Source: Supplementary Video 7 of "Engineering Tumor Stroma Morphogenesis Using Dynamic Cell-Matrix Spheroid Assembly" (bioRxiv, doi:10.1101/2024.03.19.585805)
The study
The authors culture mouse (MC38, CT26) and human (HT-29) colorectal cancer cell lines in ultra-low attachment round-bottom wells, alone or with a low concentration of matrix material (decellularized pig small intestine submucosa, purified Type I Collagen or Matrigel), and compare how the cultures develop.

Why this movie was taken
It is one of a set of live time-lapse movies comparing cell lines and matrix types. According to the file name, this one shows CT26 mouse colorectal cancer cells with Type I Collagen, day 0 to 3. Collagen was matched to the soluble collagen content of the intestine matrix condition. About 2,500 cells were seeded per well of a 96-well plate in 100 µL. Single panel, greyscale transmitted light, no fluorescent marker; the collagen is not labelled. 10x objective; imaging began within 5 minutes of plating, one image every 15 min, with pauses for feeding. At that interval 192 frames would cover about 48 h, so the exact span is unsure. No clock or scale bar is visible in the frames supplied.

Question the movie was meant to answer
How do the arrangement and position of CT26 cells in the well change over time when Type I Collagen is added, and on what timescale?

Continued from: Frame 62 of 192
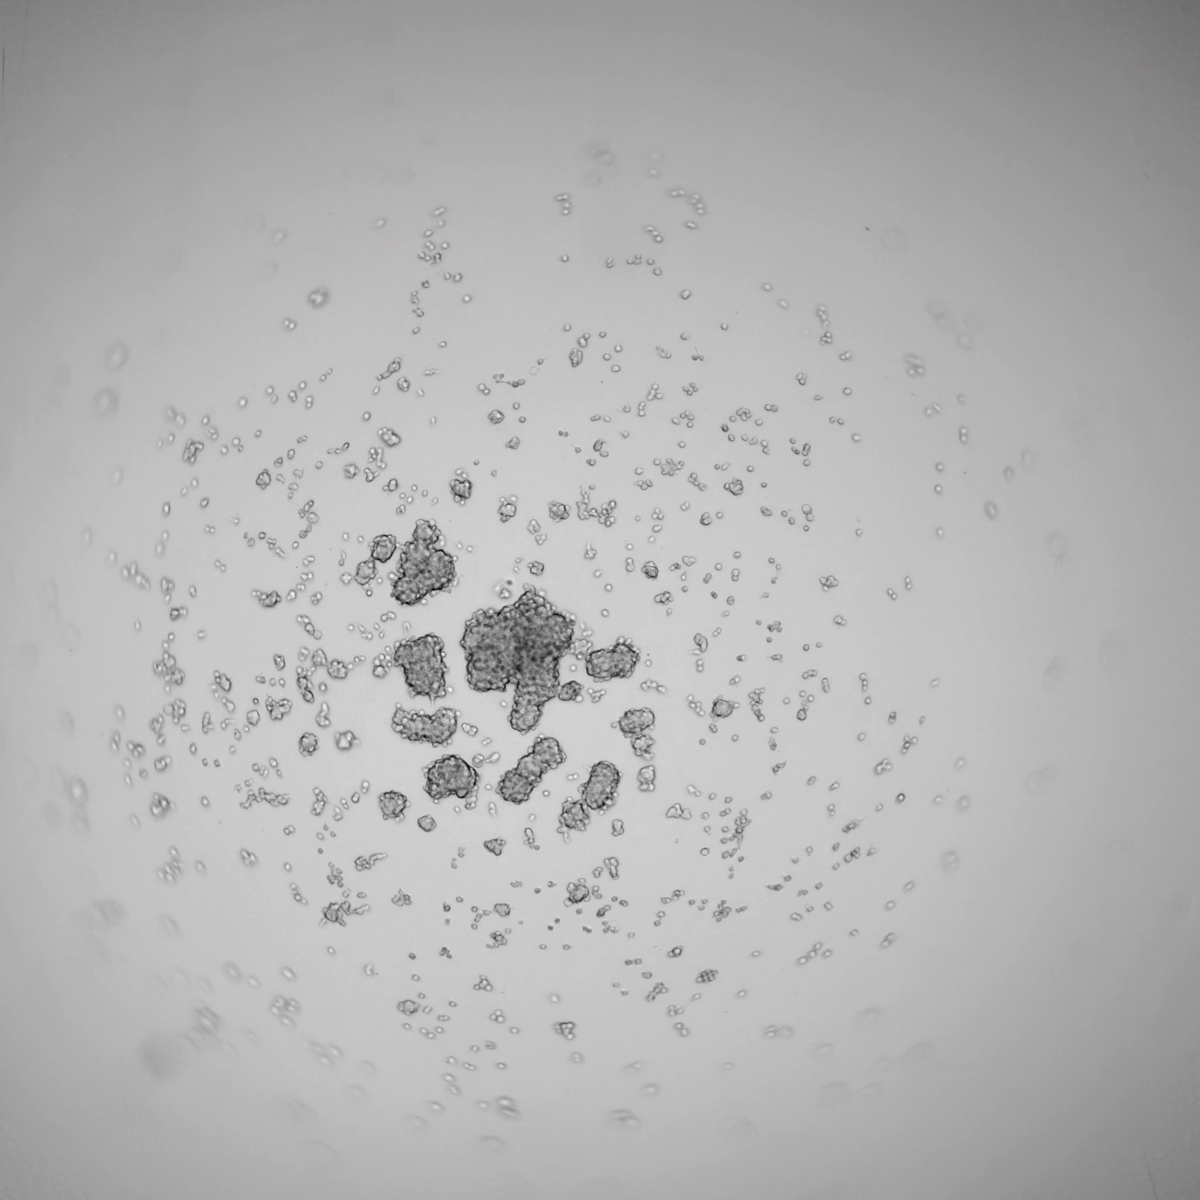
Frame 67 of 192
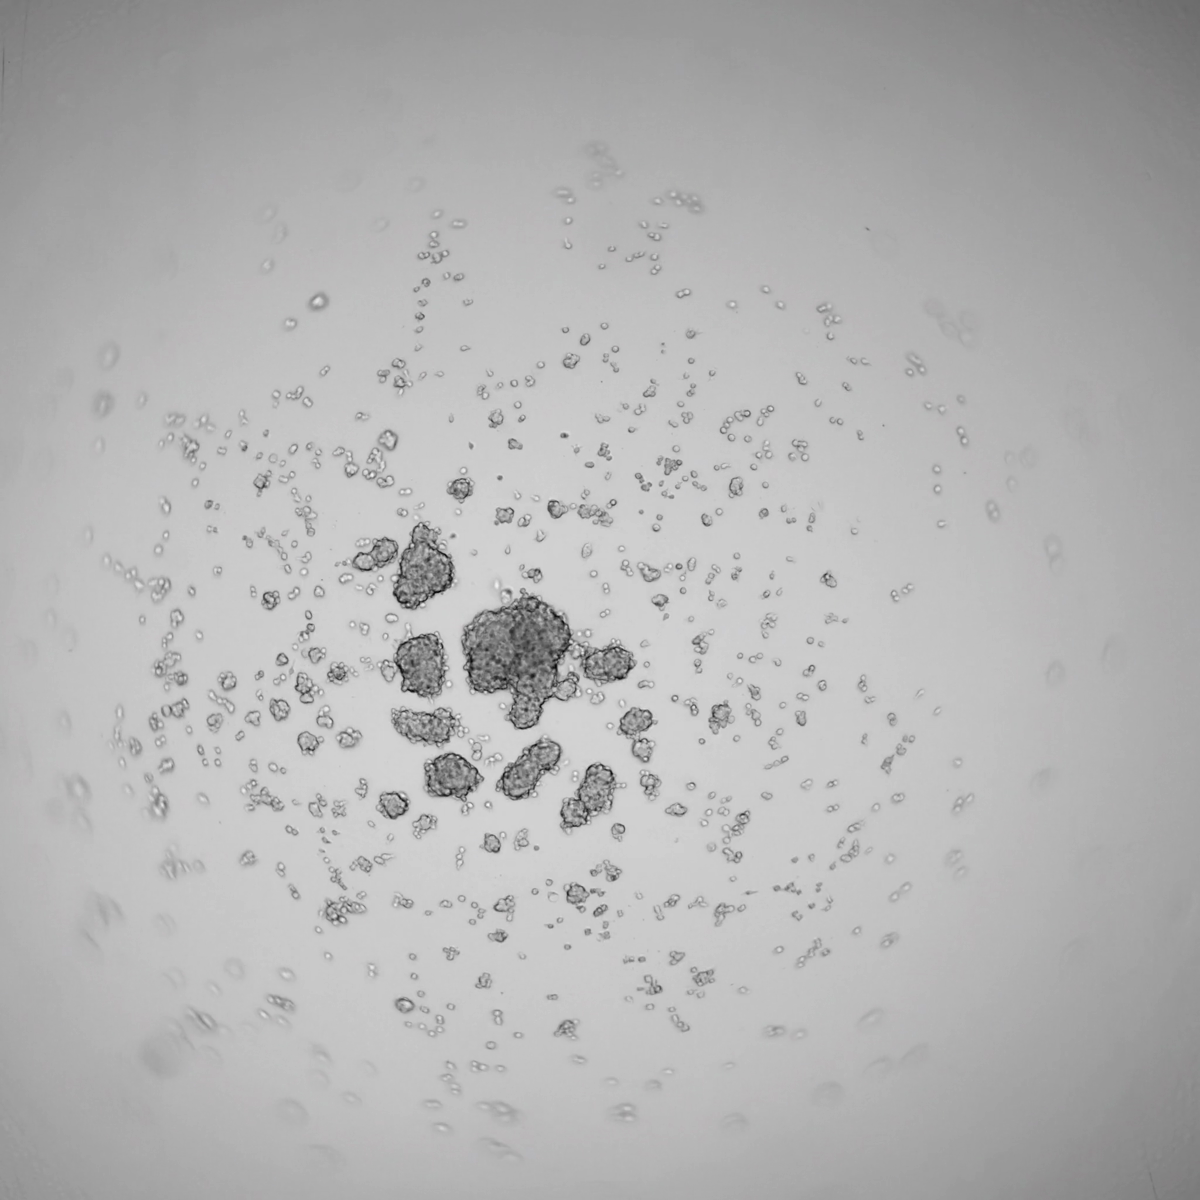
CT26 clumps are continuing to relax toward rounder shapes, with no new large-scale gathering. Over about an hour and a quarter, the waist of the lobed rod below the core has filled, leaving a smoother oval, and the two bodies beside it have joined into one wedge. Two small satellites beside the upper island have joined end to end. The core's shoulders have rounded and its stalk is a little shorter, while a small cluster now abuts the core beside that stalk.

The changes are gradual, as expected if cells slowly exchange neighbours under cortical tension while adhesive contacts spread. The filling waist suggests that the internal resistance proposed earlier slows rounding rather than locking lobes in place.

The islands are not passive droplets, however. The island on the core's upper-island side holds out a slender, straight process toward the bar below it, reaching part of the way across a gap of one to two cell widths. A small group of loose cells also lies between the core and the island on its far side. These may be the first living links between bodies that otherwise remain separate. Slope cells shift locally without a net inward flow.

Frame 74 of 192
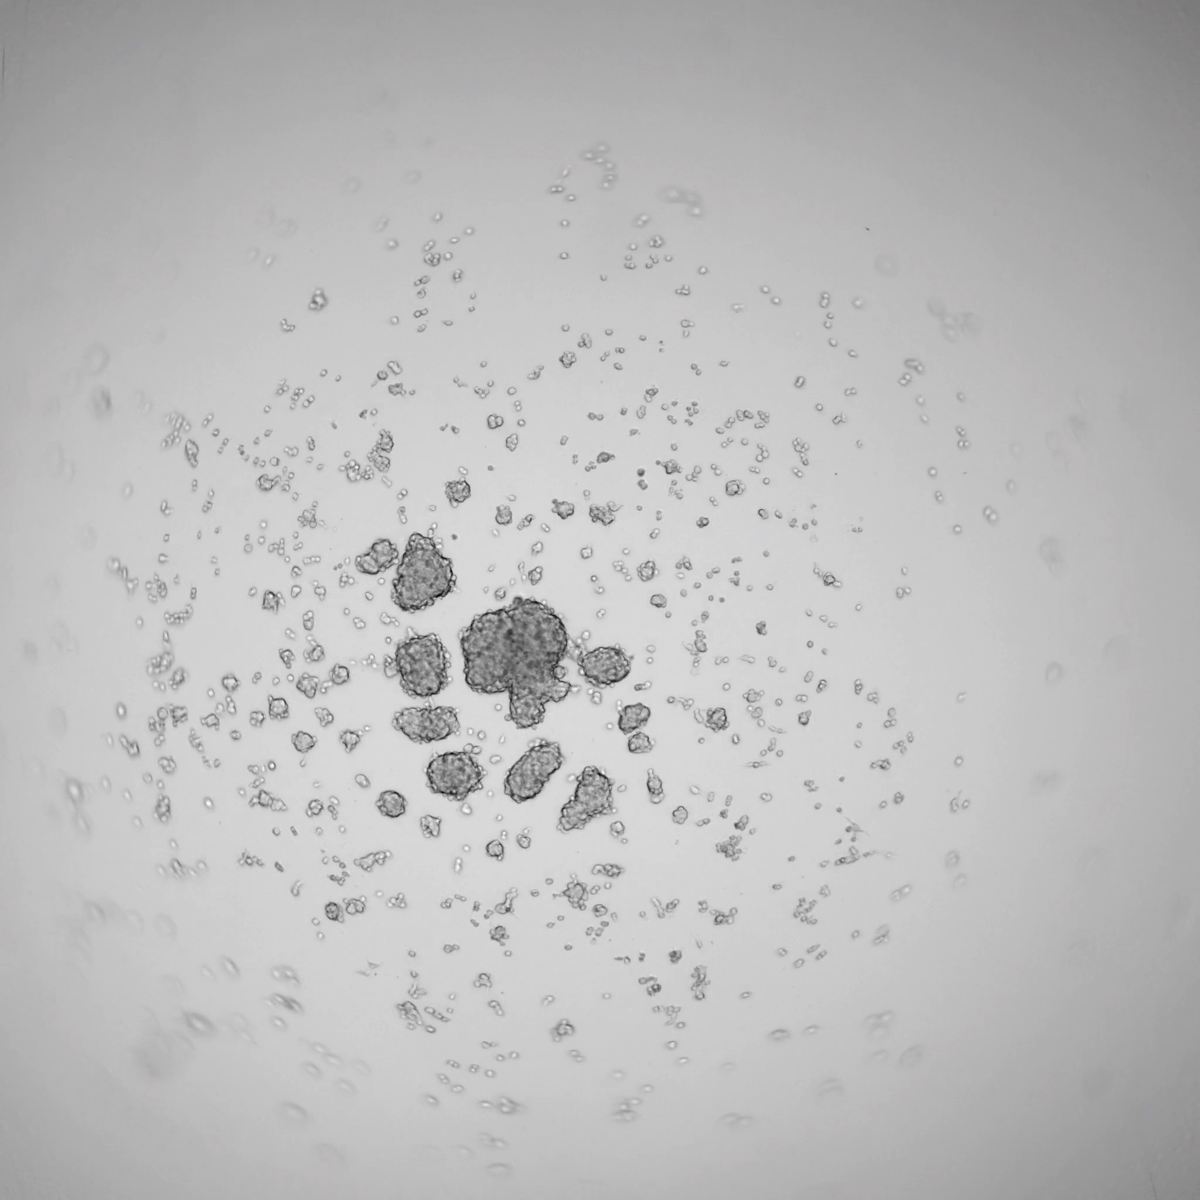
CT26 clumps are still rounding and fusing locally, and the small structures finish before the large ones. Over about an hour and three quarters, the upper island drew in much of its knob, its two-part satellite shortened into one compact body, and the rod below the core became a smoother oval. The neighbouring body filled its waist but remains wedge-shaped, and the core keeps its stalk, though the small cluster beside it is now more closely incorporated. Size dependence fits cohesive tissue under surface tension, because cells in larger masses must rearrange over longer distances. Collagen binding within clumps could contribute to the tension or the resistance.

The slender process from the island beside the core has now crossed the gap and meets the bar below, joining two bodies that are not yet in contact. Its width, thinner than a cell, suggests a protrusion or a stretched cell, possibly guided by an unseen fibril. If contractile, it could draw the two together.

Other main islands kept their spacing, so their tension still acts mainly inward. On the slopes, some loose groups have also tightened into small balls where they lie. Focus was lost for part of this interval, so the exact order of the earliest changes is uncertain.

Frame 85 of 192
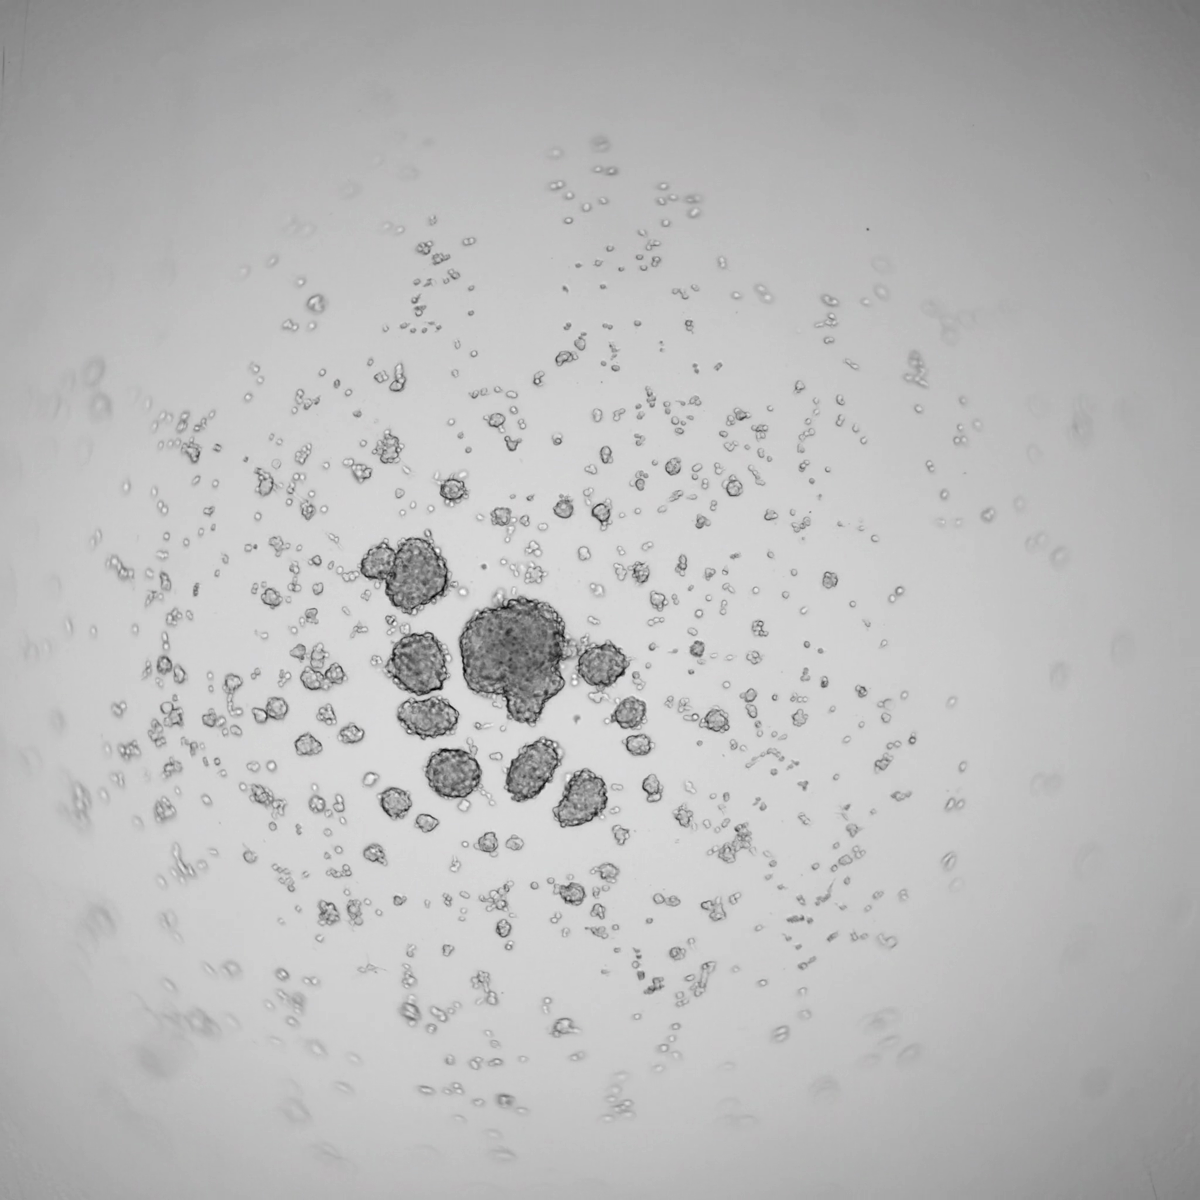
CT26 clumps are still fusing over short gaps, and tension is now smoothing their older joins. Over about two and three quarter hours, the upper island and its satellite came into contact, roughly in the first third, then broadened their junction into a lobed pair. The island moved slightly away from the core as it did so, so downhill sliding alone is a poor explanation.

The bridge between the island beside the core and the bar below it shows how such gaps may close. The slender link shortened into a wedge-shaped cell held between the two surfaces, and the gap narrowed from more than a cell width to about half of one, leaving them almost touching. A cell gripping both sides and contracting would do this, though rounding of the two bodies could also bring their surfaces together.

The core has absorbed the small cluster beside its stalk, softened the cleft between its lobes, and broadened its neck. The wedge-shaped body has gradually become an oval, so even larger clumps keep rearranging, only more slowly. Most other islands hold their spacing. Slope clusters continue to compact in place, so collection into one mass is still absent.

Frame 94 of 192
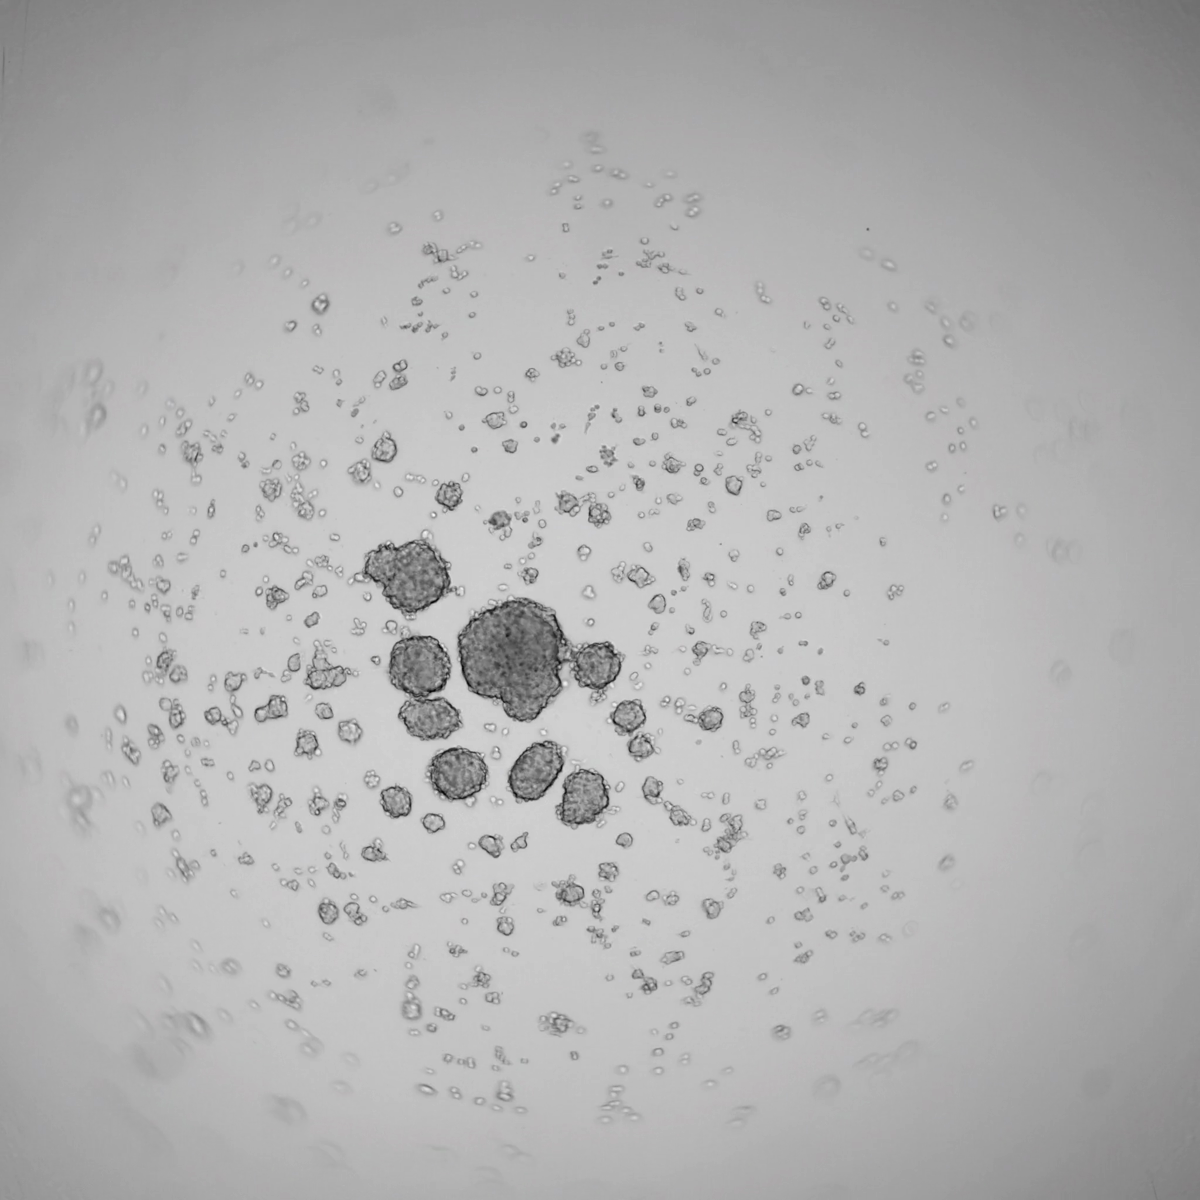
CT26 clumps are consolidating the contacts they have made, while a few neighbours draw closer across narrow gaps. Over about two and a quarter hours, the upper island and its satellite lost most of the notch between them, leaving one body with a blunt knob. The core's stalk shortened and widened into a broad bulge as the cleft above it faded. These gradual changes fit cells exchanging neighbours under cortical tension as adhesive contact spreads.

The island on the core's far side has edged toward it, and the small group of cells that has lain between them for hours, attached to the core's flank, now touches both. It could form a living bridge that transmits actomyosin pull, perhaps with unseen collagen, although a slight downhill slide could also explain so short a move. The paired islands on the opposite side, which had been linked by a single wedge-shaped cell, now appear to touch but keep separate outlines, so contact precedes tissue mixing.

Slope clusters also merge and round up in place. Most larger islands still hold their spacing, so attraction remains local.

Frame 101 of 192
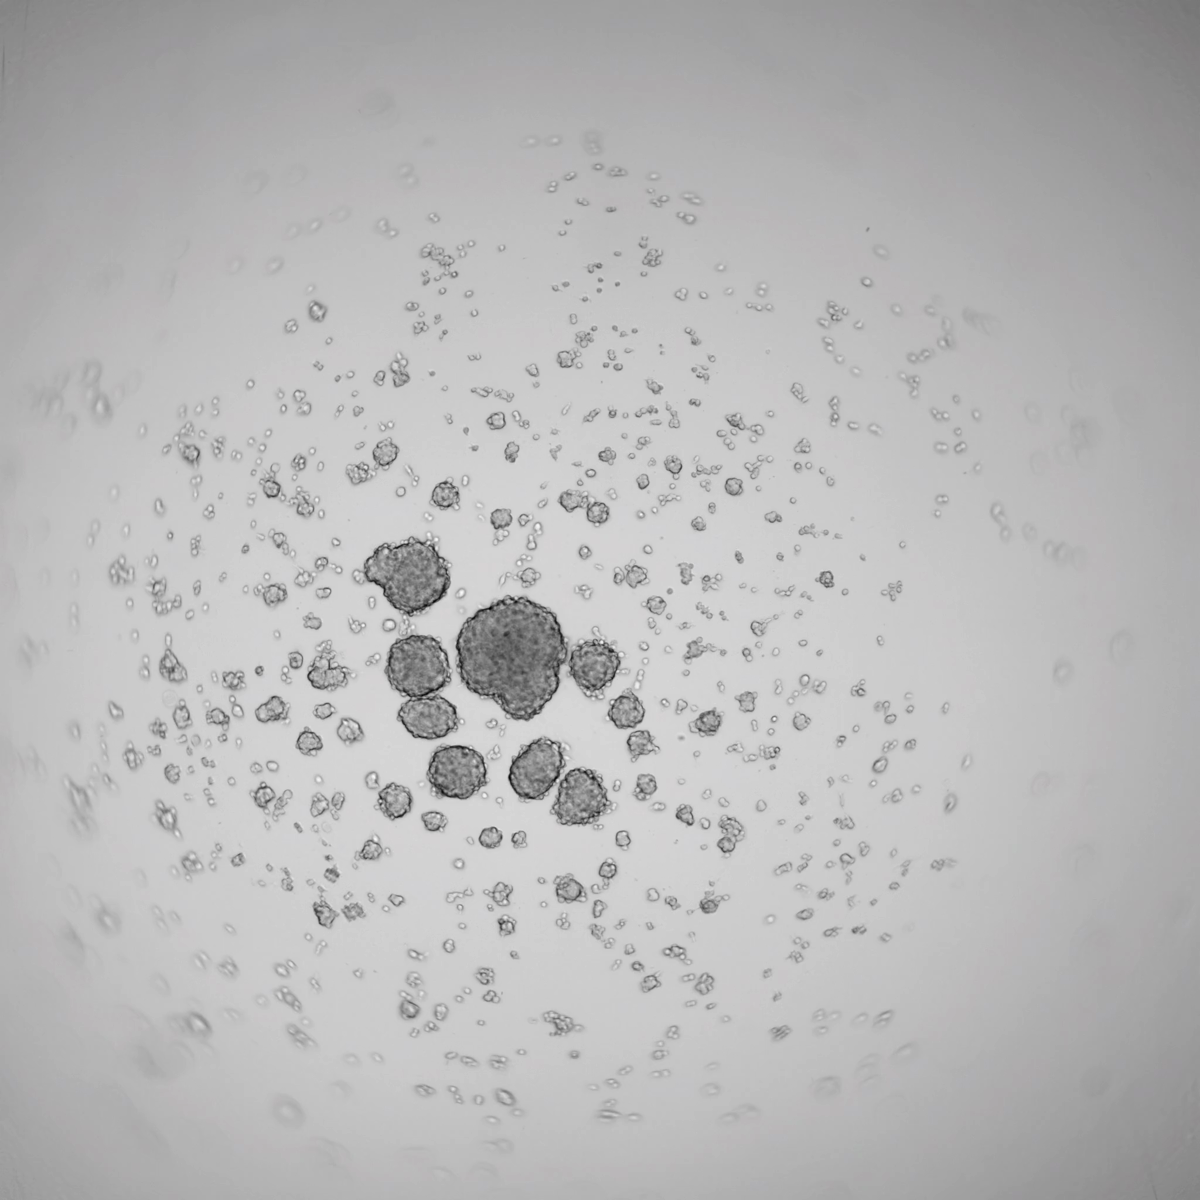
CT26 clumps are in a slow phase, smoothing older joins and holding new contacts without yet merging across them. Over about an hour and three quarters, the core's former stalk has become a slightly broader, shallower bulge. The upper island keeps its blunt knob, as expected if cells must exchange places through a thick mass before cortical tension can round it.

The island on the core's far side has edged closer as the cells that bridged them were drawn into the core's flank, leaving only a narrow gap. The two islands below the core now appear to touch. The paired islands on the core's other side still have separate outlines, so adhesion seems to hold surfaces together well before the tissues flow into one body.

A string of small cells also spanned the gap between the upper island and the upper member of that pair, widening to a foot where it met the lower body. By the end it has thickened into a loose clump in the gap, and the two islands are no closer. A cellular bridge can therefore form without pulling large bodies together, perhaps because it is too weak or slips.

Other islands keep their spacing, and slope cells rearrange only locally, so there is still no visible population-wide pull.

